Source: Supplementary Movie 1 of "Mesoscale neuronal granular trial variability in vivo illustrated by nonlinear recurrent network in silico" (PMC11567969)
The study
The authors image calcium in many thousands of layer-2/3 cortical neurons in awake mice with a large-field single-photon microscope (RUSH, 10 × 12 mm field), during repeated deep brain electrical stimulation or visual gratings, and compare the responses with a simulated recurrent network.

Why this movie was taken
It demonstrates the multi-modal recording in one head-fixed mouse (Rasgrf2-2A-dCre/Ai148D, GCaMP6f in layer 2/3, brighter when calcium rises) free to move on a treadmill. Left, top to bottom: infrared video of the face; the cortical surface through a cranial window (green, GCaMP6f), with dashed outlines that are probably registered atlas areas; a grey enlargement of the yellow box. Right, drawn from left to right as time passes: pupil area (orange), running speed (dark green, labelled "Tredmil") and activity of many neurons (black marks, one row per neuron presumably). Most imaging was at 10 frames per second; no clock or scale bar is visible. Whether any stimulus is given here is not stated.

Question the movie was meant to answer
How do pupil, running and cortical neuron activity each change over time, and is there any relation between them?

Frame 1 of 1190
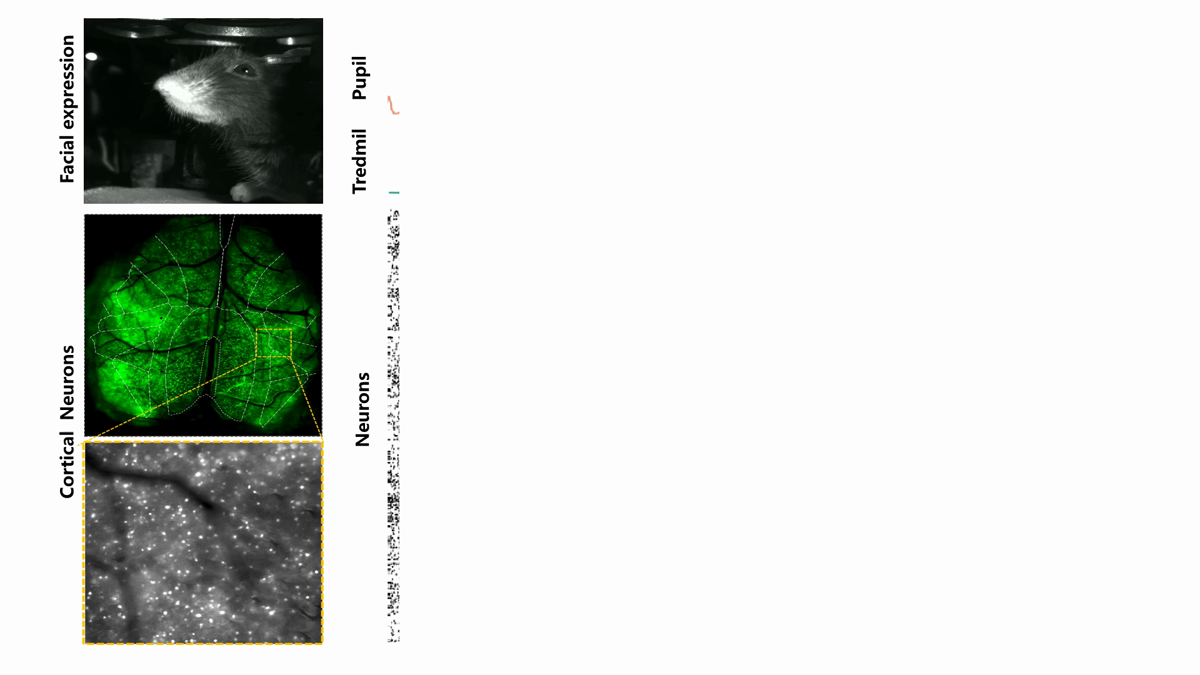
The system is the dorsal cortex of an awake mouse together with the body it helps control. Layer-2/3 pyramidal neurons exchange signals within and between areas, and when they fire, calcium enters through voltage-gated channels and GCaMP6f brightens, rising within about a tenth of a second and fading over several tenths, so each signal is a smoothed report of spiking. In other mouse studies, noradrenaline and acetylcholine released with arousal and running widen the pupil and shift the excitability of much of the cortex together. Recording face, running and neurons at once tests whether such a shared state links them here.

At the start the mouse appears to be awake and standing still: its eye is open and the running trace is flat. The pupil trace falls briefly and then levels, perhaps a small constriction as arousal settles, though so short a stretch could include tracking error. Neurons are already active without running, since marks are scattered through nearly all rows, with no silent period. Many separate cell bodies glow in the enlarged patch between blood vessels, which look dark because haemoglobin absorbs the light. The lateral and posterior left hemisphere is brighter, but expression, illumination or window curvature could explain this as well as activity. No relation between the signals can be judged yet.

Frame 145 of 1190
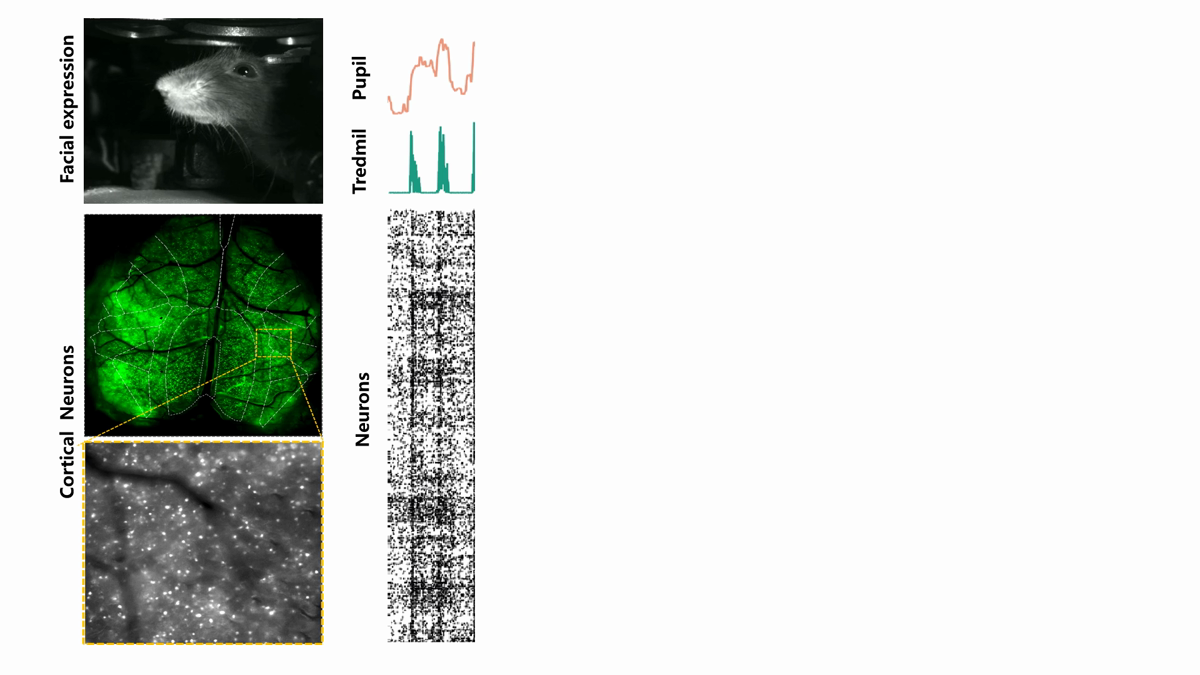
The mouse has switched from standing still to running in short bouts, and its arousal and cortical activity rise with them. Two bouts are complete and a third is starting. At each start the pupil widens and a dense column of marks crosses roughly 75–90% of the rows, so neurons across the recorded population become active almost together. A shared drive is likely: in other mouse studies, noradrenergic and cholinergic signals, motor feedback and face movement all contribute.

The coupling is not simply to speed. After the first bout the treadmill stops, yet the pupil stays wide and some groups of rows remain dense, as if an aroused state outlasts the running. After the second bout the pupil narrows, though not fully to its starting size, and the marks thin out. Other rows change little beyond the onset columns, so neurons probably differ in their coupling to this state.

The cortical pictures are identical to those at the start, so they are stills and the rows alone report changing activity; brain movement at run onset cannot be checked. Which signal leads cannot be resolved: the traces rise within a few frames of one another, and the face video runs about eight frames ahead of them.

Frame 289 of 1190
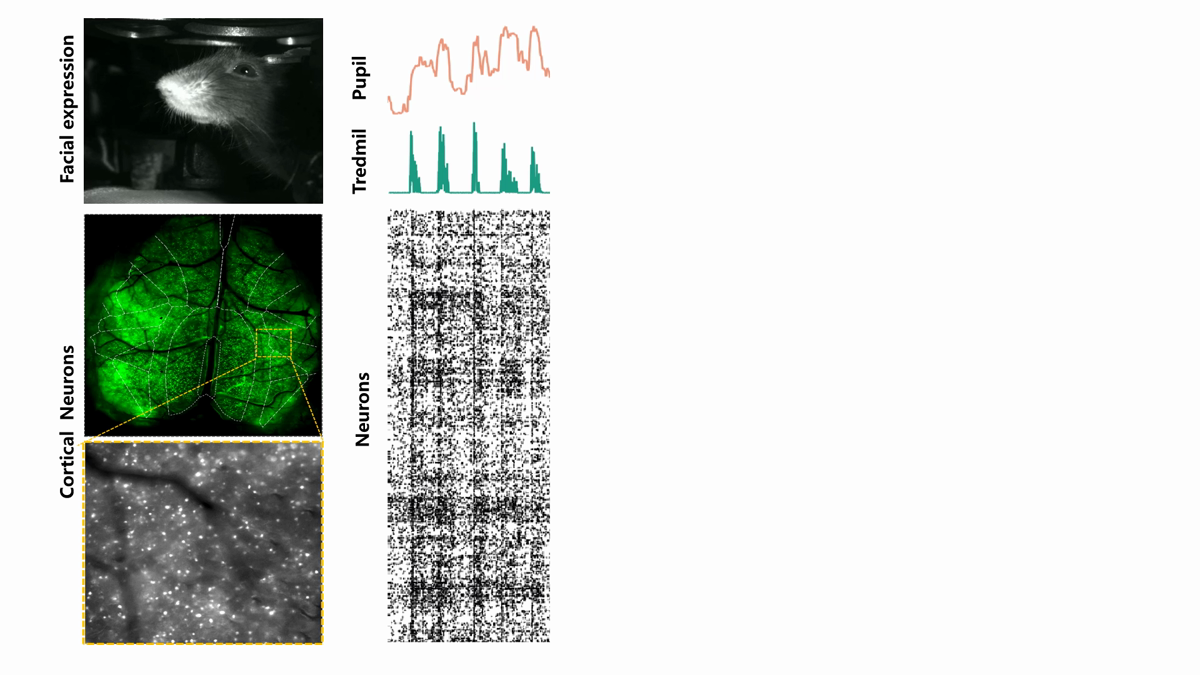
The mouse has repeated the run-and-stop cycle, finishing its third bout and adding a fourth and fifth, and its pupil widens with each. Arousal therefore recurs with running, but not in proportion to speed: the pupil is widest around the two slower, later bouts. It also re-widens briefly after the third bout with the treadmill still, just after a second burst in nearly two-thirds of the rows, and between bouts it never returns to its starting size, probably because arousal has risen to a higher baseline.

The cortex responds differently from bout to bout. The fast, short third bout brings a sharp column across most rows, but the columns at bouts four and five are thinner and reach only about two-thirds of them. One upper group of rows, dense through the first three bouts, thins in the pauses afterwards, while a middle group is as dense during the fourth bout as during the earlier ones. Arousal probably combines with other inputs, such as movement or adaptation, to decide which neurons join in. The fairly even spacing of bouts could reflect an unstated stimulus or the animal's own rhythm. By the end running has stopped and the pupil is narrowing again.

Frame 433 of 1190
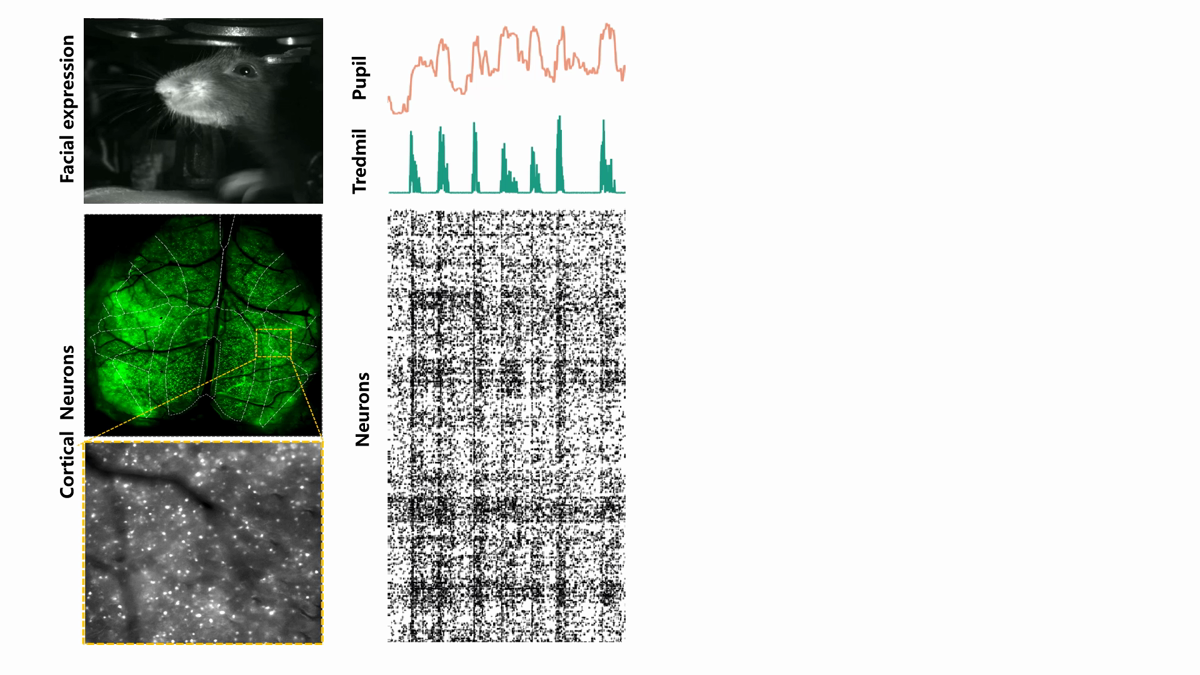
The mouse runs twice more, and pupil and cortex join each bout, but in different proportions. The sixth bout reaches the highest speed so far. Its column crosses about two-thirds of the rows, no more at its peak than at bouts four and five, but lasts through the bout, so average recruitment returns to the level of the first three. The weaker activity at bouts four and five was therefore not a steady run-down through adaptation or bleaching. The seventh bout starts almost as fast, then slows and lasts longer; it widens the pupil at least as much, yet its extra activity gathers mainly in middle and lower groups of rows while many others stay sparse. Arousal probably sets a broad gain, with other inputs deciding how many neurons join, since peak speed alone does not predict it.

Between these bouts the pupil fluctuates at an intermediate size without running, and most rows thin out, consistent with a raised resting arousal that does not itself sustain the dense firing. This pause is longer than earlier ones, which weakens the idea of a regularly timed stimulus. By the end the treadmill has stopped and the pupil trace has narrowed. A forepaw is sweeping into view below the face, but before every bout so far such limb movement has appeared some 8–12 frames ahead of the treadmill trace. The eye's pupil leads its plotted size similarly, so the video probably runs early and the paw need not be a movement the treadmill misses.

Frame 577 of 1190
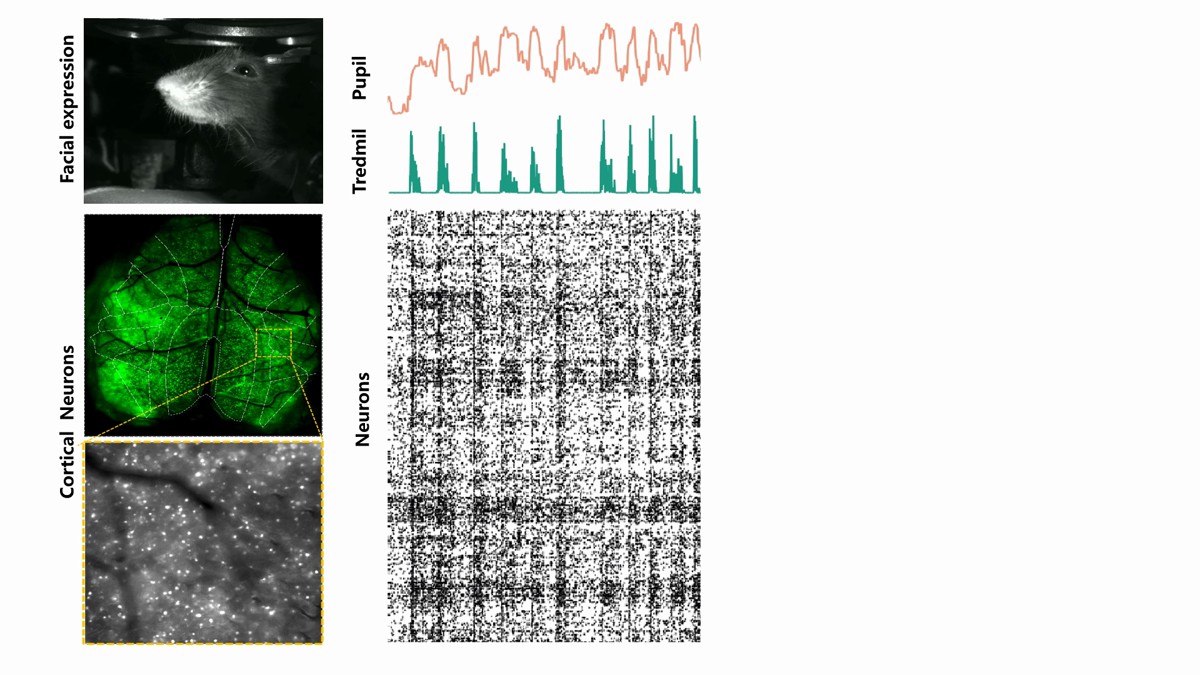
The mouse now switches between rest and running more often, adding an eighth to an eleventh bout with shorter pauses than before. Its pupil still widens with every bout and narrows between them, so arousal follows the faster rhythm instead of staying saturated. After the eighth bout the pupil shrinks more than in most recent pauses, yet stays larger than at the start, so the raised baseline persists. The slow tenth bout widens the pupil at least as much as the fast ninth, again separating arousal from speed.

Most neurons still join these events: columns of marks accompany the bouts, clearest at the fast ninth and at the latest one, so close repetition has not exhausted the shared response. Recruitment remains uneven. The upper group that was dense early joins the latest bout strongly but does not regain its sustained activity. One lower group stays about twice as dense as the average row through the pauses, though below its early level, whereas the lowest dense group now falls near the average between bouts. Stable differences in neuromodulatory or motor input could explain the persistent group, but the changes in the others suggest that coupling itself can drift.

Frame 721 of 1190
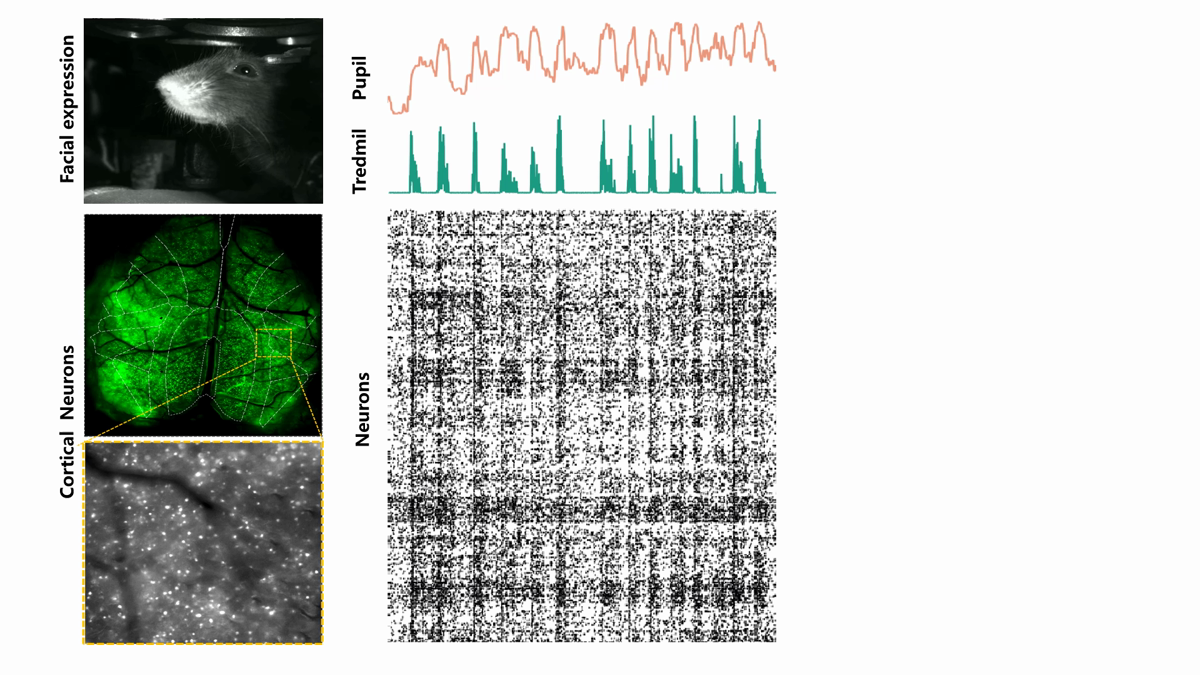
The mouse ends its eleventh bout, pauses, then runs two more fast bouts, and its arousal and cortex re-engage with both. During the pause the pupil stays fairly wide and re-widens twice, reaching sizes seen during the early bouts, and firing climbs in parallel. A very brief treadmill movement then coincides with a column across just over half of the rows, dense in the upper and lowest groups, as wide as at some full bouts. A single step or twitch can therefore accompany broad recruitment, although rising arousal had begun before it.

The twelfth bout brings one of the densest columns yet, across nearly nine-tenths of the rows, and the pupil widens sharply. The thirteenth, almost as fast, widens the pupil as much but recruits only a little over half of the rows at its peak, again separating speed and arousal from the breadth of cortical response. Between the two the pupil narrows and most rows thin, with one lower group remaining densest. The forepaws move below the muzzle during this gap, but the video leads the traces by about fourteen frames here, so these are probably the first strides of the thirteenth bout. The upper group that was dense early joins the bouts but does not regain its sustained activity. By the end running has stopped, the pupil has narrowed and many rows are thinning.

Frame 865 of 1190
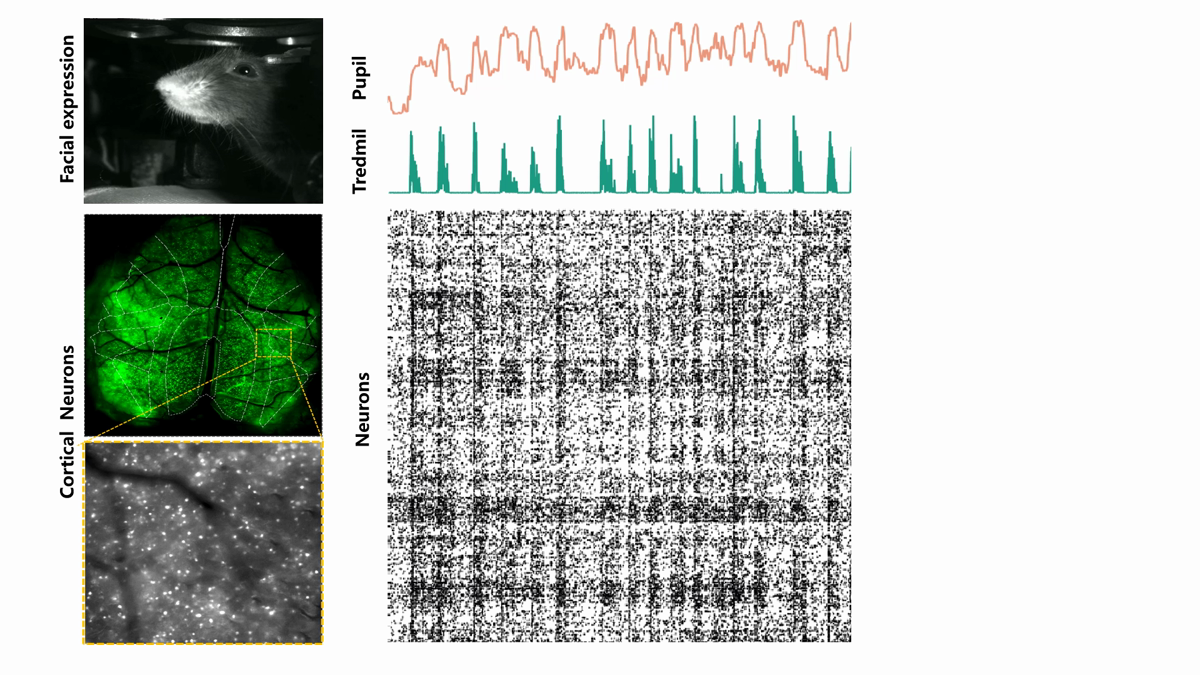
The mouse completes a fast fourteenth bout and a somewhat slower fifteenth, and starts another as the interval ends. Its pupil widens each time and narrows between bouts, still staying above its starting size, so arousal remains tied to running late in the recording.

The cortex joins both bouts with different timing. At the fourteenth the first column is densest in the lower groups; upper and middle rows fill in later, as the running slows, giving the fullest column just as the bout ends. A small set of upper rows then falls almost silent. At the fifteenth many rows join together at the start, with middle and lower groups densest. Arousal therefore probably opens the network to recruitment, while inputs specific to each phase of a bout select the participants.

The lower group that had stayed dense through earlier pauses now thins between bouts, and the lowest one, already intermittent in earlier pauses, thins further. This weakens the idea that stable inputs keep the lower groups active, and suggests that their coupling drifts too, as the upper group's did. Bleaching is a poor explanation, because those rows still fire strongly at the fifteenth bout.

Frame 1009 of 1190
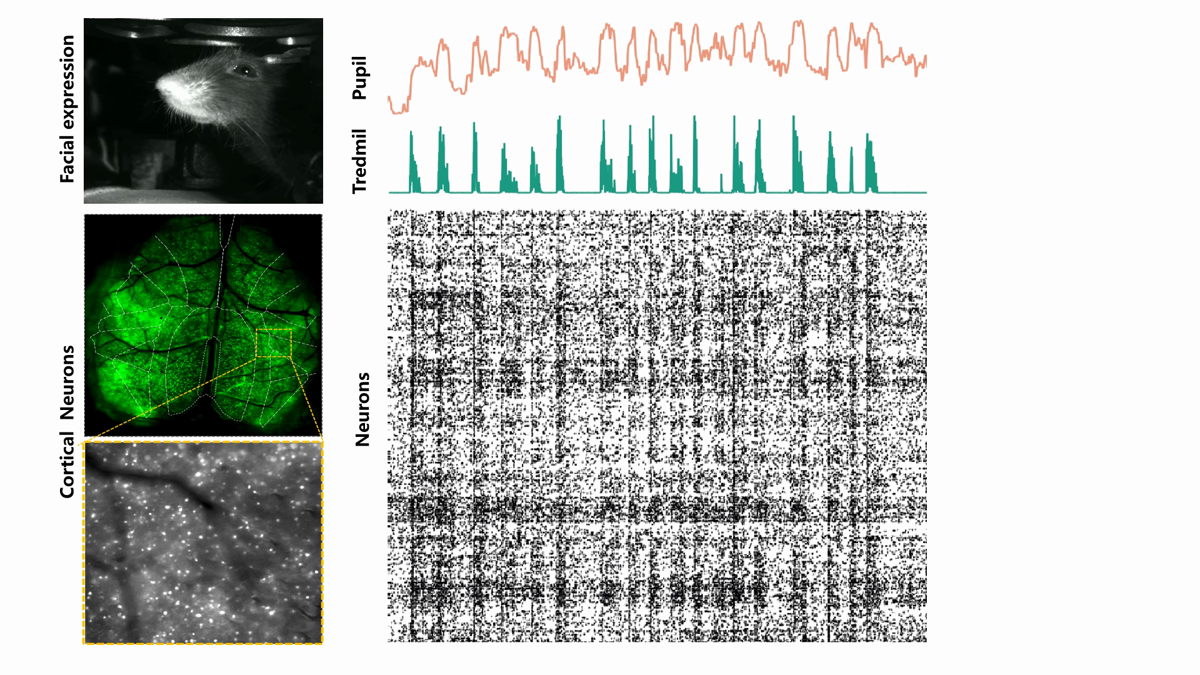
The mouse runs twice more, then settles into its longest still period so far, and its cortex changes from shared bursts to more scattered firing. The brief sixteenth bout and the broader seventeenth both widen the pupil and bring dense columns across many rows, so even a short run can recruit the wider population.

Once the treadmill stops, the pupil narrows and hovers at an intermediate size with only small fluctuations, and no comparably strong column appears. That supports the link between population-wide events and running or the arousal that comes with it. The pupil still does not return to its starting size, so the animal probably remains alert rather than drowsy.

The resting cortex is not silent. The lower group that was dense through most earlier pauses stays thin, while the lowest group recovers to become the densest and upper and middle groups keep firing in irregular patches. Without a strong common drive, local recurrent activity or untracked sensory and facial inputs probably shape who fires. Rest therefore seems to redistribute activity among neurons as well as reduce their synchrony.

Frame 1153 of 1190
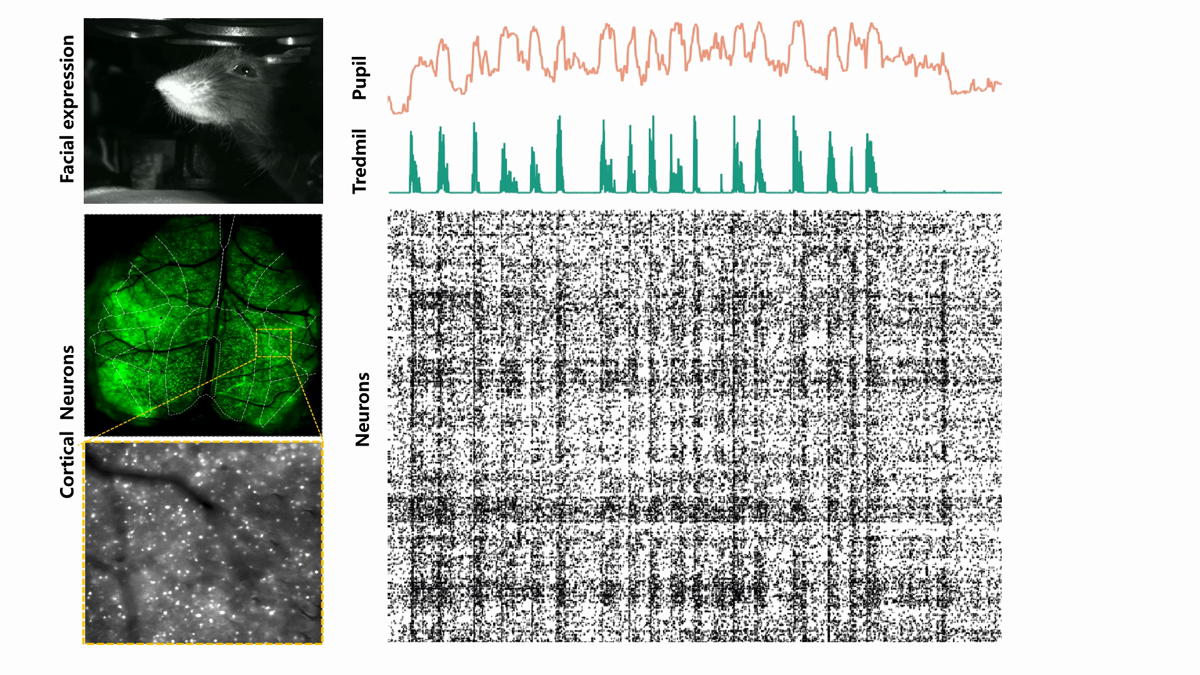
The mouse stays at rest, but its cortex fires two more shared bursts before arousal drops. A small one, in about half of the rows, comes with the treadmill still. The larger one then crosses about two-thirds of the rows, as many as at several running bouts, while the treadmill registers only a tiny movement, so population-wide events do not require a running bout. Upper, middle and lower groups join together, while the topmost rows and those between the lower groups respond little. The face video shows a quick sweep of the whiskers and muzzle some 18 frames earlier; since the video has been running ahead by about that much, the sweep probably coincided with the large burst. In other mice, facial movement alone raises cholinergic and noradrenergic axon activity in cortex (PMC10238096). A later muzzle shift without a whisker sweep has no matching column, so not every facial movement recruits the network. Brain motion could contribute.

The pupil widens only slightly around the larger burst, then narrows abruptly to its smallest size since the pause after the second bout, still above its starting level. The eye stays open and its pupil visibly shrinks, so this is not a blink; gaze also shifts slightly. Noradrenergic drive has probably fallen, though a light change remains possible. Many rows then thin without falling silent, consistent with weaker shared drive. The pupil recovers slightly by the end without running or another comparable column.

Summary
Layer-2/3 neurons in dorsal cortex share local signals and broad inputs tied to arousal and movement. In other mouse studies, noradrenaline and acetylcholine carry much of that arousal signal and also accompany pupil widening (PMC5105162; PMC10238096). Times here are movie frames on the traces, because no clock is shown. The cortical pictures are stills, so only the rows of marks report changing activity, and the face video runs ahead of the traces by about 8 frames early and 18 late.

The mouse began still, with a small pupil and scattered neuronal activity (frame 1). From about frame 20 to 917 it ran in seventeen short bouts. Its pupil widened with each and narrowed between them, but never quite returned to its starting size. Many neurons became active together at bouts, most widely near frames 25, 145, 640 and 897, where nearly nine-tenths of the rows fired; at others only about half to two-thirds did, whether the mouse ran fast or slowly. A brief step near frame 617 also came with a broad burst.

After about frame 917 the mouse rested, and firing became more scattered. Near frame 1045 about two-thirds of the rows fired together with almost no treadmill movement, probably during a quick sweep of the whiskers. The pupil then narrowed abruptly and stayed small, and many neurons fired less without falling silent.

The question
The movie answers this partly. The mouse ran intermittently and then rested, its pupil rose and fell with the bouts, and its neurons alternated between scattered and shared firing. Frames 289, 577 and 865 show the three signals rising together repeatedly; frame 1153 shows shared events becoming rare once running stops. Read from the plotted traces, the three signals correlate moderately (about 0.6 for running with pupil or neurons, 0.5 for pupil with neurons), and pupil with neurons still weakly, about 0.3, while the mouse is still. The relation is not proportional: across bouts, peak speed predicted neither how many neurons joined nor how wide the pupil grew. The near-synchronous burst at rest shows that running is not required. The movie cannot establish which signal leads or the cause, and it comes from one mouse, with stimulation unstated.

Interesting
The burst near frame 1045, followed by pupil constriction, could mark an exit from high arousal, or simply a facial movement, since a whisker sweep fits its timing once the video's lead is allowed for. I am confident of the sequence but not of a link, since it happened once. Longer recordings with time-stamped face tracking, brain-motion correction and noradrenaline sensors could test it.

Groups of neurons appear to change their coupling to the aroused state. An upper group lost its sustained firing after the early bouts, and a lower group, about twice as active as average through most pauses, fell close to the average late. I am moderately confident of the change, though focus drift could contribute and cannot be checked from still pictures. Following the same cells across days, with their areas mapped and a calcium-insensitive reference, would help.

The pupil's resting size stayed raised after the first bout, which could mean arousal lasting far longer than each run. I am fairly confident of the shift but not its cause, because the initial quiet period was short and lighting may have changed. Longer baselines at constant light, with locus coeruleus recording or silencing, could test this.

